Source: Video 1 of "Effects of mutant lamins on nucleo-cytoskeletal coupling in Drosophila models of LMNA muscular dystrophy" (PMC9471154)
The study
The authors express wild-type or mutant Lamin C (LamC, the fly A-type lamin) in Drosophila larval body wall muscles and test the mechanical properties of the muscle nuclei by pulling on the nearby cytoskeleton with a fine glass needle (microharpoon).

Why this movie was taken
It is the wild-type LamC control. A third-instar larva was opened into a muscle fillet, kept in buffer with Hoechst 33342, which labels DNA and so shows the nuclei (greyscale, single panel). The microharpoon, seen on the right, is inserted about 10-15 µm from the edge of a nucleus and is set to pull 30 µm away from it, along the long axis of the fibre, at 2 µm/s. 20x objective with 1.6x Optivar; no scale bar. The stated interval is 5 s, but the figure gives shorter times, so timing is uncertain.

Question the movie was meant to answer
When the cytoskeleton near a nucleus is pulled, what happens to the position and shape of that nucleus?

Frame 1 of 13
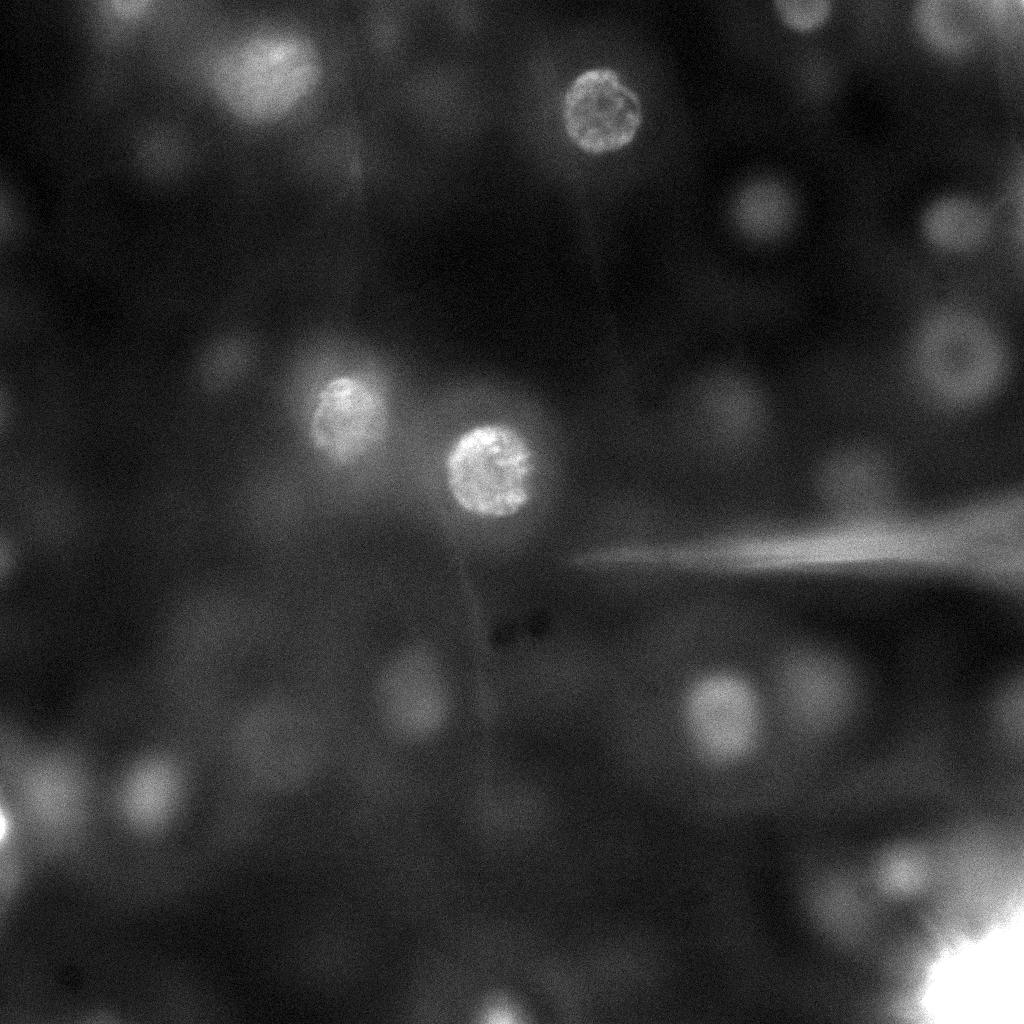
Each larval body wall muscle is a single giant cell, a syncytium whose many nuclei share one contractile cytoplasm. Each nucleus is held in place by the surrounding cytoskeleton: actin, microtubules and spectrin-like linkers connect to LINC complexes (nesprins and SUN proteins) that span the nuclear envelope and bind the lamina beneath. In this control the lamina contains wild-type LamC, the A-type lamin, which in other cells gives nuclei much of their stiffness. The needle will pull on cytoplasm rather than on the nucleus, so any nuclear movement or stretching must come from force carried through the cytoskeleton. Displacement will mainly report coupling, and elongation will report how far the nucleus yields.

The nucleus nearest the needle tip now looks unstrained: it is nearly round, with a smooth outline apart from a slight notch on the needle side, and no point is drawn toward the tip. Hoechst shows its chromatin as bright clumps and strands spread through the interior, probably reflecting the polyploid genome of these muscle nuclei. A slightly oval neighbour lies on the far side and could show how far force spreads, if it shares the same fibre. Blurred nuclei lie at other depths. Hoechst leaves the cytoskeleton unseen, so its tension can only be inferred from the nuclei.

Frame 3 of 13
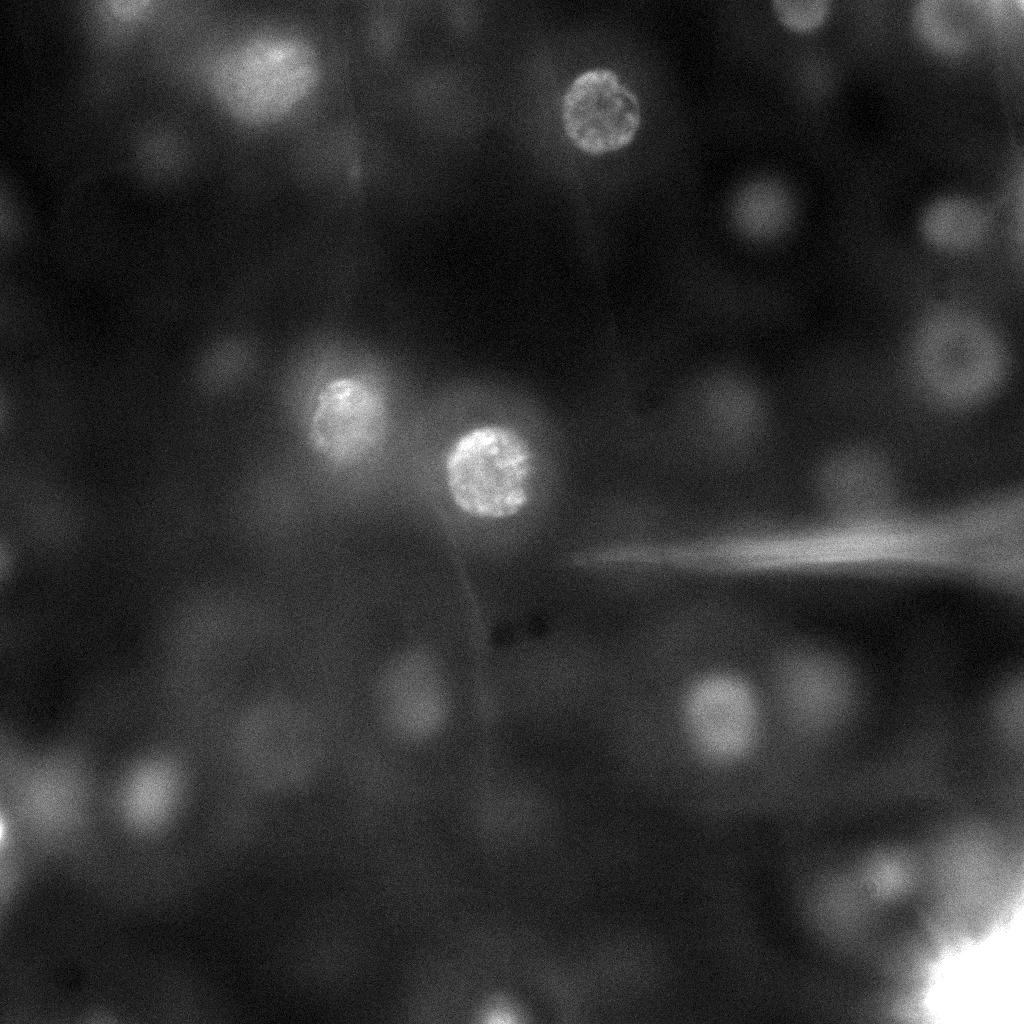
The muscle is still in its resting state. The needle tip has not withdrawn from the nearest nucleus, so no pull has visibly begun. That nucleus keeps its near-round outline, its needle-side notch and the same pattern of chromatin clumps, and its spacing from the oval neighbour is essentially unchanged. The slight shift shared by the needle and nearby structures, no more than a few percent of a nuclear diameter, looks like drift of the preparation rather than force reaching the nucleus.

This steadiness gives a useful baseline: the fibre is not visibly contracting, and inserting the needle has not set off a slow deformation. The cytoskeletal forces on the nucleus are probably balanced, although Hoechst cannot show whether that balance carries much tension or little. Blurred tissue beside the bright mass, well away from the target nucleus, shifts a little more, probably because it is loosely attached, and says nothing about nuclear coupling.

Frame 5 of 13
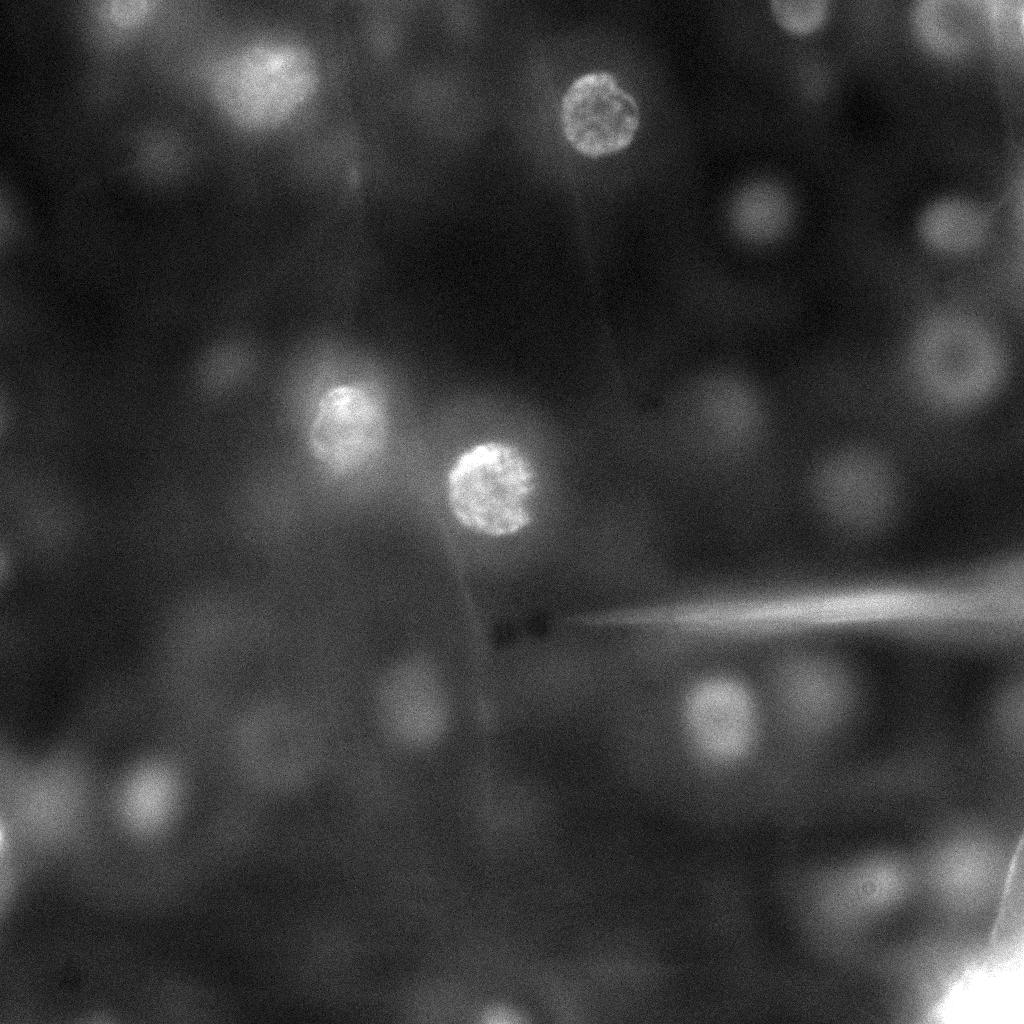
The needle has begun to load the cytoskeleton, and the nearest nucleus is following. The tip has swept sideways, across its own shaft, by about two-thirds of a nuclear diameter, mostly in the second half of the interval. The nucleus has moved the same way by roughly a fifth of a diameter, while nuclei on the needle's side and well beyond it have barely shifted, so this is local force transmission rather than drift. Something, perhaps myofibrils and other attachments, holds each nucleus back.

The oval neighbour has moved about half as far as the target. Blurred nuclei in line with it, much farther from the needle, have moved by a similar amount, so its movement does not simply fade with distance. That row of nuclei is shifting together, either dragged along or carried by a slight contraction of its own.

The target remains nearly round, about 2% longer and with no point drawn out. At this load it is mostly being carried along, consistent with a stiff wild-type LamC lamina or simply with low force so far. LINC complexes probably carry part of the pull, but surrounding cytoplasm dragging the nucleus would look the same. The pull runs crosswise to the needle shaft, so the notch does not face the pulling direction.

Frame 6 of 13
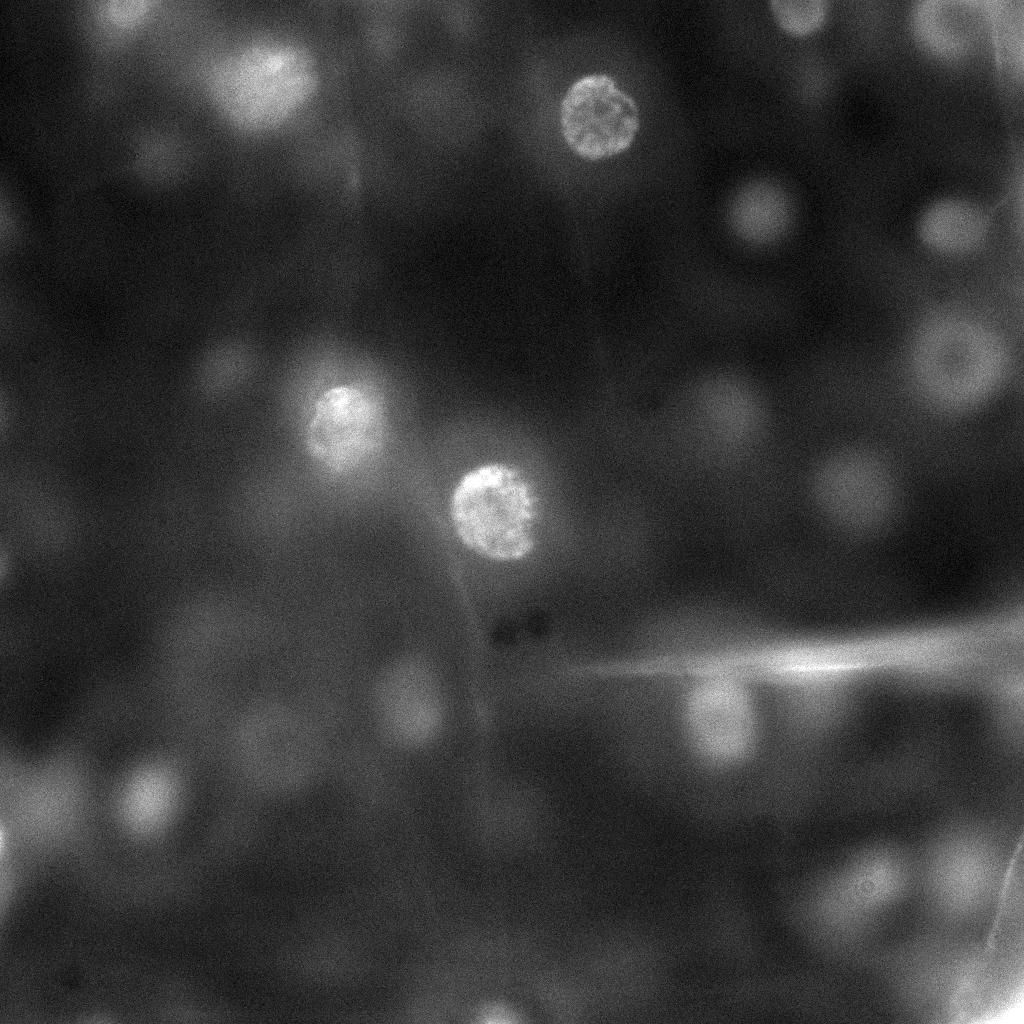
The pull is now reaching the nearest nucleus more effectively: it moves about a quarter of its diameter while the tip advances just over half. That is a larger share of the tip's motion than before, as expected if the intervening cytoskeleton has been pulled taut, although a delayed viscous response would look similar. The gap along the pull still widens, so the network between them is stretching, shearing or slipping, and takes up much of the imposed displacement.

The nucleus has now begun to yield. It is about 5% longer than at rest and 2-3% narrower, and its edge nearest the needle is drawn out into a blunt corner aimed at the tip. Force is therefore arriving at the envelope on the side facing the needle, as physical attachments such as LINC complexes would deliver it, though dense cytoplasm clinging to the nucleus could do the same. Its lamina and chromatin still resist deformation better than the surroundings resist being displaced, consistent with functional wild-type LamC but not proof of it.

The oval neighbour and its row barely move this time, so they are not following the needle step for step. A faint line between the two nuclei, running roughly along the pull, may be a fibre border; if so, the neighbour belongs to another cell.

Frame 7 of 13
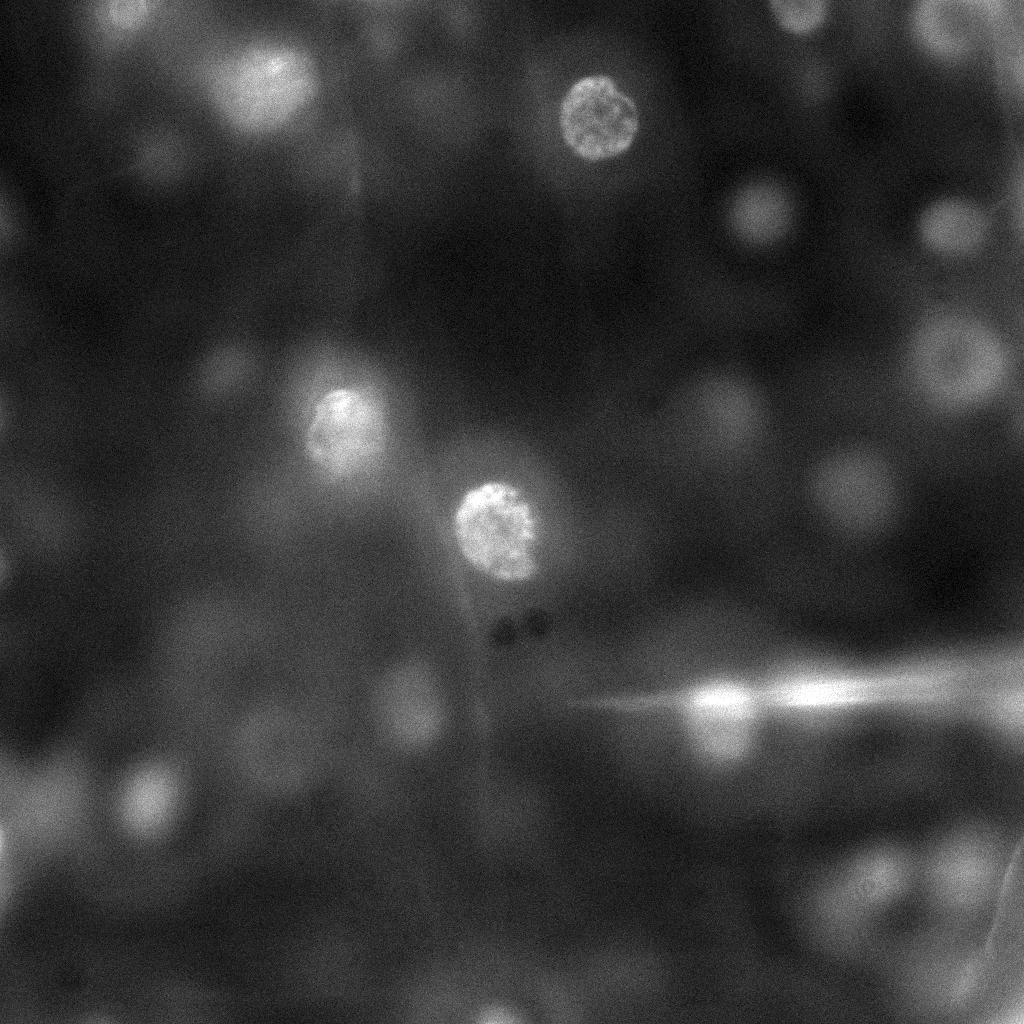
The target nucleus keeps following the pull and receives a growing share of it, moving about a fifth of its diameter while the needle advances a little over a third. That share has risen from about a fifth or a quarter when loading began to just over half. Slack in the cytoskeleton between them may have been taken up, or the network may stiffen as it stretches. The needle covered less ground this time, however, so a nucleus catching up through viscous cytoplasm would give the same trend.

The nucleus is also deforming further. It narrows by another 4% and lengthens by about 2%, so it is now 7-8% longer and about 7% narrower than at rest, with its projected area unchanged. The blunt corner facing the needle reaches about 15% farther from the nuclear centre than before the pull, and the long axis points toward the tip. This is a modest, lopsided stretch: the wild-type LamC nucleus yields locally where force arrives, while the opposite side stays rounded.

The oval neighbour shifts only a few percent of a diameter. The blurred nucleus crossed by the needle stays put, so it probably lies at another depth, mechanically isolated; its brighter edge is overlap with the needle, not a chromatin change.

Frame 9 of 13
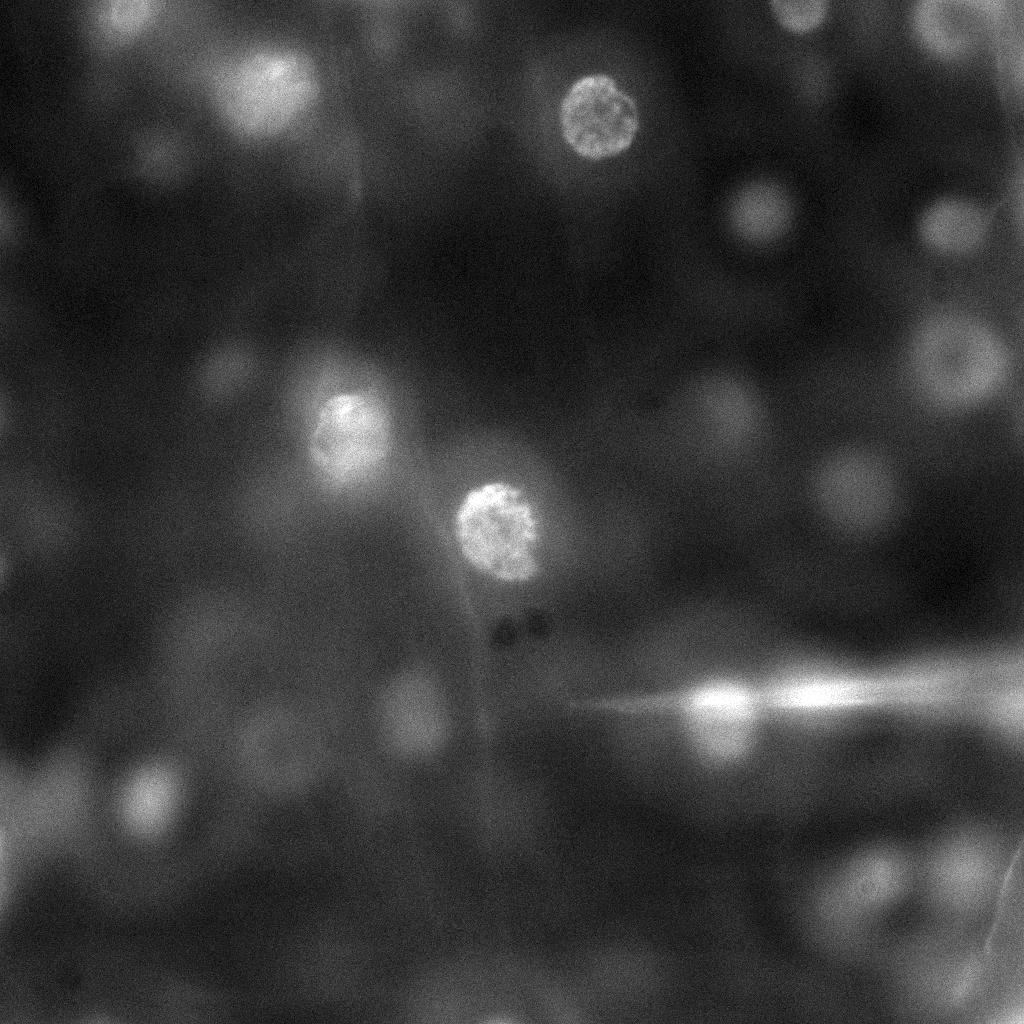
The pull has essentially stopped, and the target nucleus is now held in its displaced position. The needle tip and the nucleus each shift by no more than a few percent of a nuclear diameter. The nucleus neither springs back nor creeps onward, and it keeps its stretched shape, with the blunt corner still drawn toward the tip. Cytoskeletal pull and the resisting attachments are probably balanced. The lack of further advance weakens slow viscous catch-up as the reason for the rising share of motion and favours a network pulled taut, although fast relaxation before frame 7 remains possible. The elongation neither grows nor relaxes over about 10 s, so the nucleus shows no visible creep under whatever load persists.

The oval neighbour instead moves late, by just under a tenth of its diameter along the pull and slightly toward the target, almost all of it in the second half of the interval. Blurred nuclei in line with it, spread along most of the visible length of that strip, jump with it, while the target across the faint line does not. This supports the line being a fibre border. A whole strip moving at once while the needle is still looks more like a slight contraction or slip of that fibre than strain spreading from the needle; Hoechst cannot distinguish contraction from slip.

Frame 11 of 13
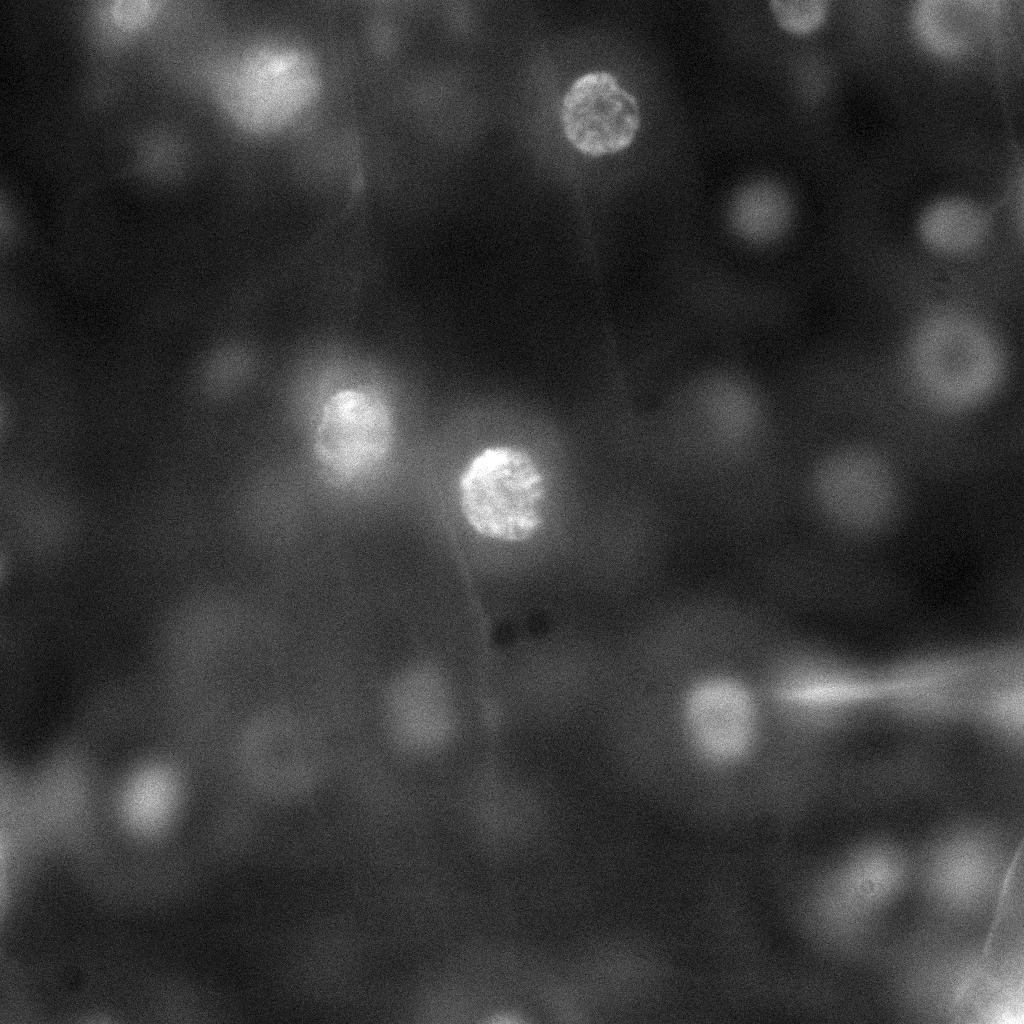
The needle has let go, and the stored tension is pulling the target nucleus back toward its starting place. Nucleus and needle hold still through frame 10; by frame 11 the tip has withdrawn along its shaft and blurred, probably lifting out of the tissue, and the nucleus has recoiled by about two-fifths of its diameter. The stretched cytoskeleton and its anchors therefore behaved partly like a spring, and the earlier stillness was a hold under load. Roughly 60% of the displacement is recovered; the rest may be slow viscous return, slippage or damage.

The nucleus springs back in shape as well. The corner drawn toward the needle retracts to its resting reach, and roughly 70% of the lengthening is lost. The chromatin pattern also returns close to the one seen before the pull, so its change under load was mostly reversible, although a shift in focus may contribute. A largely elastic strain has been released from a nucleus that stayed intact, as expected for wild-type LamC.

The oval neighbour shifts only about 5% of a diameter, mostly toward the retreating needle, as the target also does, so withdrawal tugs the nearby tissue slightly. The recoil along the pull is local, as expected of a separate fibre or weak coupling. The nucleus formerly under the needle stays put with its outline intact, confirming overlap.

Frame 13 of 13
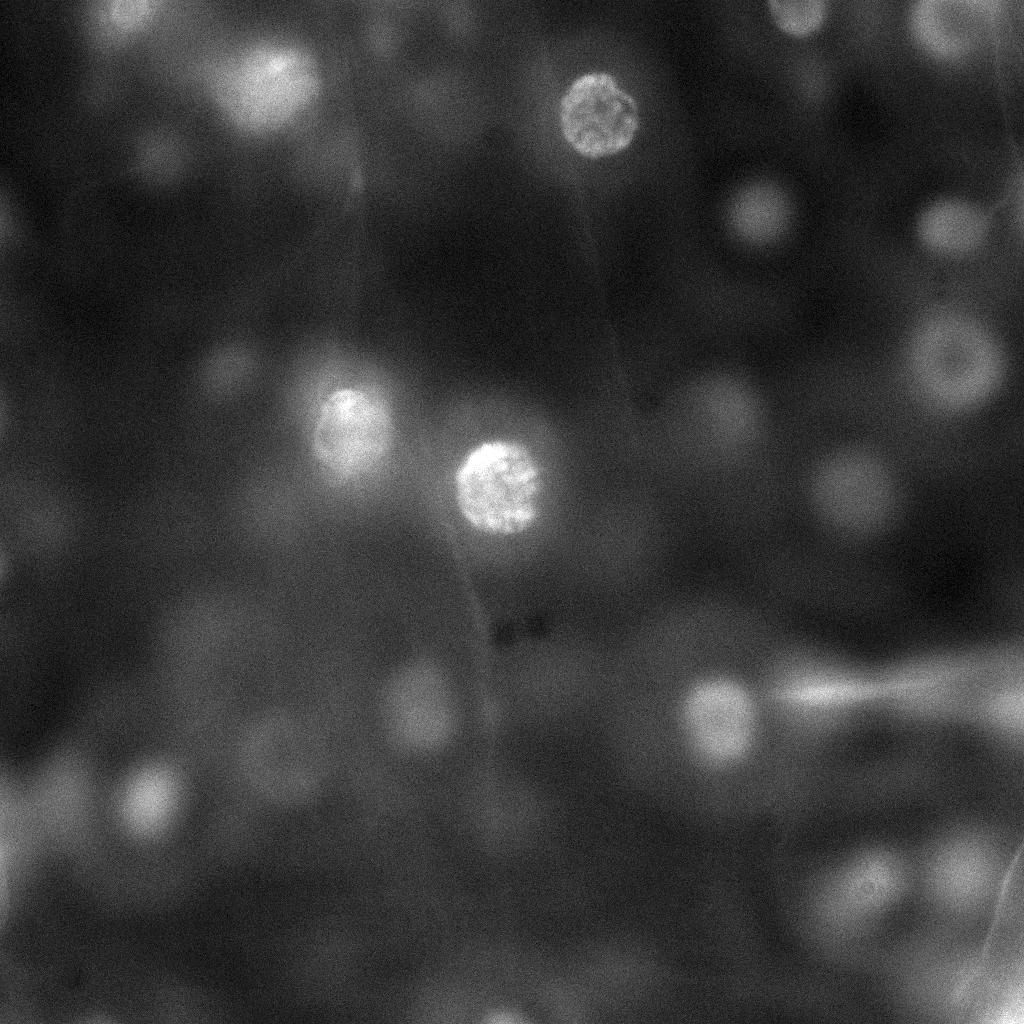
The muscle cytoskeleton is still relaxing, but the fast elastic recoil has given way to a slow creep. The target nucleus moves back another 7-8% of its diameter toward its starting place, more in the first half of the interval than in the second, while the oval neighbour and more distant nuclei shift only a percent or two. This slowing return fits a viscoelastic network, in which springlike elements recoil first and viscous cytoplasm or rearranging crosslinks lag. Recovery now reaches roughly 70%. The movie ends before a clear plateau, so the remaining fifth of a diameter could be unfinished recovery, slippage or damage around the needle path.

The nucleus is nearly round again and intact, with its notch and no visible chromatin leaking out. It is within about 1% of its resting length and still 2-3% narrower, so its shape has recovered more completely than its position. In this control, then, pulling the cytoskeleton displaced the nucleus far more than it deformed it, and the modest stretch was largely elastic, consistent with strong coupling to a deformation-resistant nucleus. Attributing that resistance to wild-type LamC needs the mutant comparison.

